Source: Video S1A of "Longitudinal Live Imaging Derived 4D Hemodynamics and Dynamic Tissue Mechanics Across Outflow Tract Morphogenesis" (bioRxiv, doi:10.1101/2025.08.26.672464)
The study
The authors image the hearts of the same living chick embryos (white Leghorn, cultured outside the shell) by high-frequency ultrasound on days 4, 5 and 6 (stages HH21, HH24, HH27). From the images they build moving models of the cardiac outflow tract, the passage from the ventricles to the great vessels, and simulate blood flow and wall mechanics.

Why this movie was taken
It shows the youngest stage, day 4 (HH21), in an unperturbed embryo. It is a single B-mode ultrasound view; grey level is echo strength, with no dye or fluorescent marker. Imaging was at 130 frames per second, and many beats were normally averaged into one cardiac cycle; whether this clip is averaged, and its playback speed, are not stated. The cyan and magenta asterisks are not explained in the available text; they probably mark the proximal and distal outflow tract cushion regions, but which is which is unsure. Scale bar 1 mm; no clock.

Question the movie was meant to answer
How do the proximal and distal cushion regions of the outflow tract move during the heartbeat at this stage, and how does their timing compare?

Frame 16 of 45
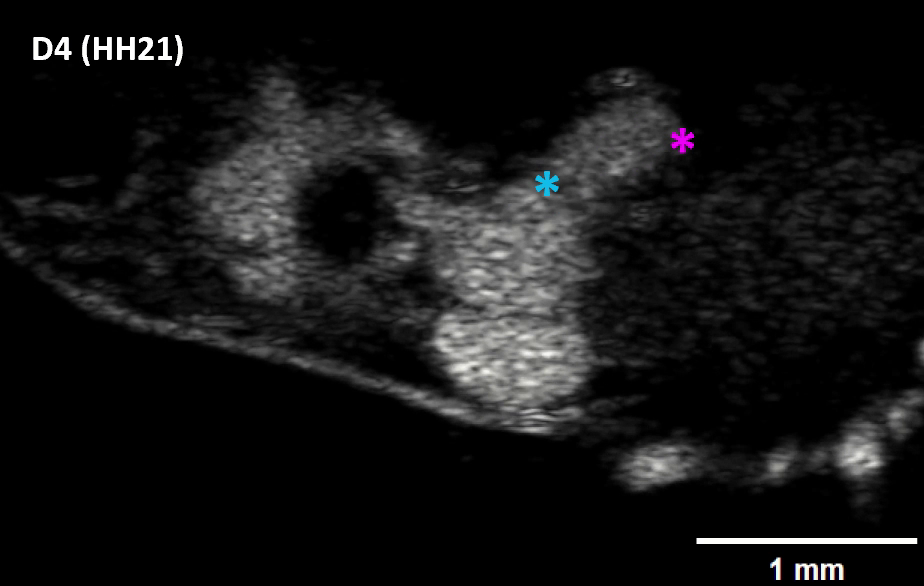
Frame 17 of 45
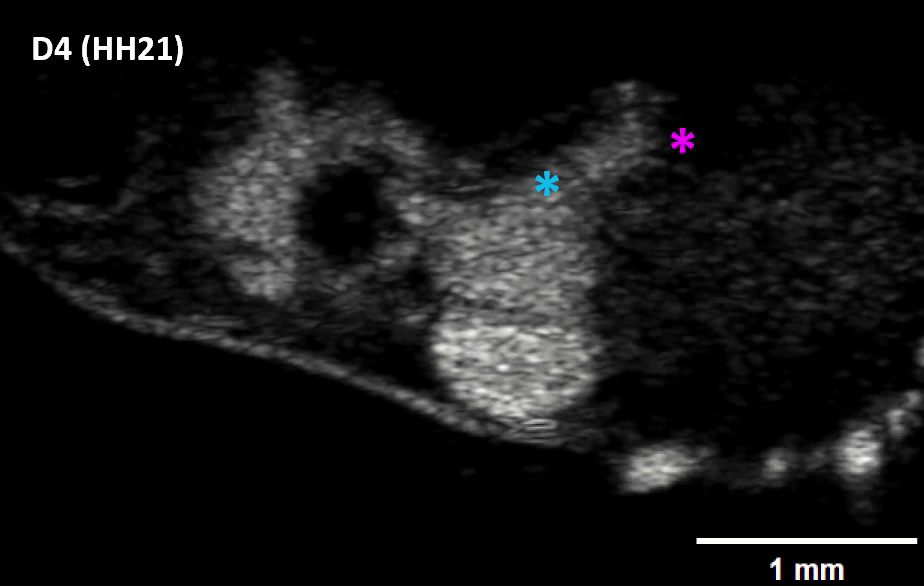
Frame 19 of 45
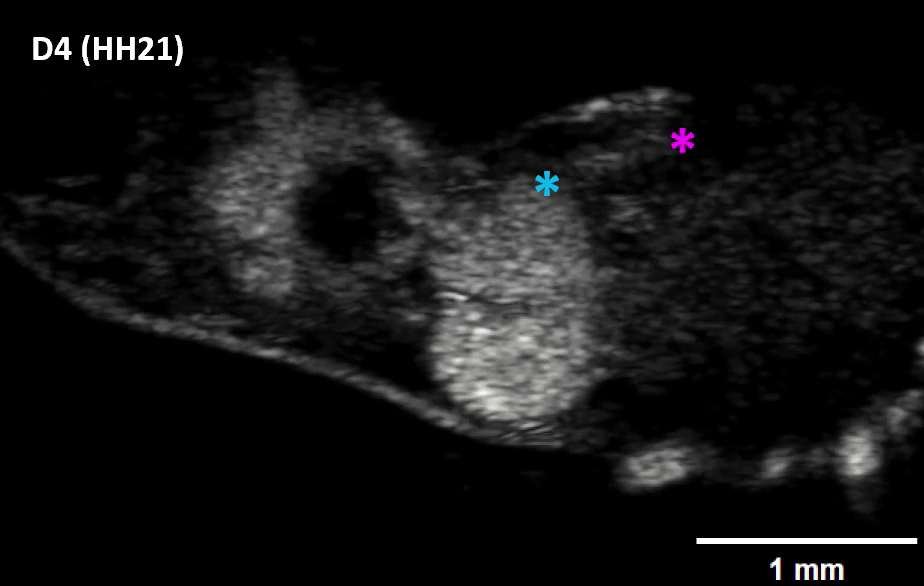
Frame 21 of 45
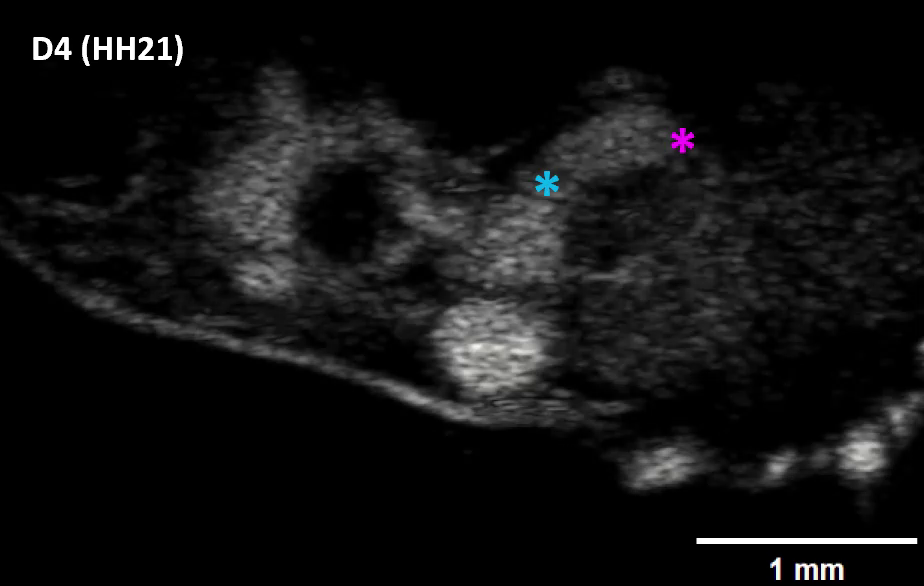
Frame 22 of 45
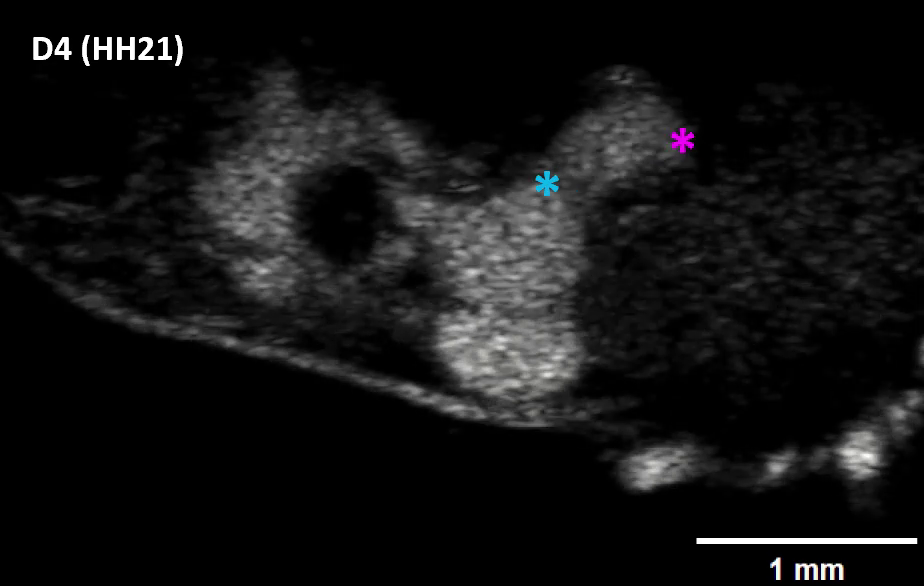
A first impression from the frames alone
Closure travels from proximal to distal, but opening is nearly simultaneous. Seen: at frames 17, 30 and 36 the proximal blood core is already thin or faint while blood still bridges the distal neck. At frames 19, 31 and 38 the bridge is nearly or fully gone. At frames 21, 27, 33 and 40 speckle runs past both marks with no resolved order. Inference: closure behaves like an active travelling squeeze, whereas opening looks like a pressure-driven or global release, so the two regions would differ mainly in time spent open. The distal cushions would then bear flow and pressure for longer. Proximal-first closure is established at the slightly younger HH18 (PMC3402486); the asymmetry with opening is the part worth testing.

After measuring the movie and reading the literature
Young heart outlet closes in sequence, reopens faster
In one day-4 chick heart clip the outlet passage empties from the ventricle end toward the arteries and refills along its length with little or no delay, as the source paper already reports for this same movie, although a short ventricle-first delay on refilling cannot be excluded.

The outflow tract of a day-4 chick heart has no valve leaflets; two cushion regions must shut to stop backflow. The first reader saw the ventricle end empty before the arterial end, with no order on refilling, and proposed an active travelling squeeze followed by a pressure-driven release.

The main test against this came out mixed. Fixed-point echo gives a closing lead of 0.17 cycle (95% 0.10-0.23) and an opening difference of 0.01 (-0.06 to 0.07). Lumen width, which searches for the tube, gives a closing lead nearer 0.10-0.14 and a proximal-first opening trend of 0.03-0.04 with linear phase. With refined phase at one threshold, opening and closing leads become alike (0.15 and 0.13), largely through an unstable point at the proximal tip. Proximal-first closing holds in 6 of 6 closing frames, though two are negligible by width; 5 of 5 refilling frames are slightly wider proximally. Closing order is thus secure in this clip. Strict simultaneity is not; 'little or no opening delay' is as far as it goes.

The data are thin. Only frames 14-40 move, 14 and 28 nearly match, and the clip may replay one averaged beat. One frame lies on the steep part of the opening. This is one clip, one slice and one embryo; no second day-4 embryo or 3D correction was available.

Day 5 is a useful contrast: two replayed images show the proximal limb filled while the distal neck is dark, so a clear opening delay is visible when present. Day 6 could not be ordered.

Cause is untested. Work at HH18 reports proximal-to-distal closure with active proximal contraction (PMC3402486); the source authors call the HH21 event passive luminal collapse. The movie records neither activation nor pressure. The limb is filled or filling beside a small or shrinking atrium in 4 of 4 frames with a bright ventricle, which sits awkwardly with a purely ejection-driven opening. But frame 39 has a shrinking atrium and a collapsed limb, limb filling does not follow ventricular echo (r = 0.04), and ventricular size was not measurable.

The pattern is already published with this movie: at HH21 both regions recover simultaneously although the proximal cushions close first (Fig. 1F, Video S1A). All six main figures and the day-4 simulation S2A were viewed; none plots a measured cushion delay, and the simulated closure was imposed. What remains new is rough delay values from one clip and a caution about the word 'simultaneously'. The score is low.

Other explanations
1) Short hidden opening delay, proximal first: supported by width in 5 of 5 frames and by 7 of 9 frames by echo; one refined width fit makes it as long as the closing delay. About 50% that some delay exists; about 20% that it matches the closing delay.
2) Tube sliding through the slice or along its length: limb tip withdraws and upper wall drops in frames 17 and 36; longitudinal motion is largest proximally at HH18 (PMC3402486). The closing lead shrinks from 0.13-0.17 with fixed points to roughly 0.10-0.14 with width that searches for the lumen, and much of it sits at the proximal tip. Against: narrowing also progresses through the middle points. 20% as main cause.
3) Passive emptying as ventricular pressure falls (close to the authors' wording): not excluded. 30%.
4) Ordering or averaging artefact: closing order survives three phase assignments and single frames. Under 5% for closing order; higher for exact opening times.
5) Opening by ventricular ejection: against it, the limb is filled or filling with a small or shrinking atrium in 4 of 4 frames (21, 27, 33, 40). For it, the ventricle itself was not measured. Open.

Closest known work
Nearest: the source paper (bioRxiv 10.1101/2025.08.26.672464; listed as PMC12407944; its PDF opened): the same claim for this movie. What is left as new is only rough delay values for one clip, and the caution that a short opening delay is not excluded.
PMC3402486 (opened): HH18 chick, 4D OCT; lumen closes proximally to distally, proximal part active, distal part may follow pressure; expansion time falls and contraction time rises distally; opening put down to myocardial relaxation helped by ejection pressure. Same: closing wave and the mechanism argument. Differs: younger stage; no statement of simultaneous opening in passages read.
PMC4827265 (opened): HH18; sequential expansion and contraction, more synchronous in some banded hearts. Differs: normal expansion sequential.
PMC6463052 (opened): HH14-18; lag of maximum expansion nearly constant in normalised time. Differs: closing and opening not separated.
PMC6889516 (opened): HH25 whole heart; outflow tract treated as collapsed during ventricular diastole. Differs: stage; no regional outflow timing in passages read.

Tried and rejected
Counting beats as independent repeats: rejected, frames 14 and 28 near-identical and S1B plainly replays images. First-two-component ring ordering: uneven phase, replaced by linear, refined and masked folds. Refined-phase echo opening times scattered from 0.01 to 0.18. Width fits at threshold 50, and at the proximal tip generally, unstable; kept in the report because some go against the asymmetry. S1C could not be ordered. No wave speed in mm/s claimed, since playback rate and this embryo's heart rate are not stated. S2A set aside as timing evidence because closure was imposed.

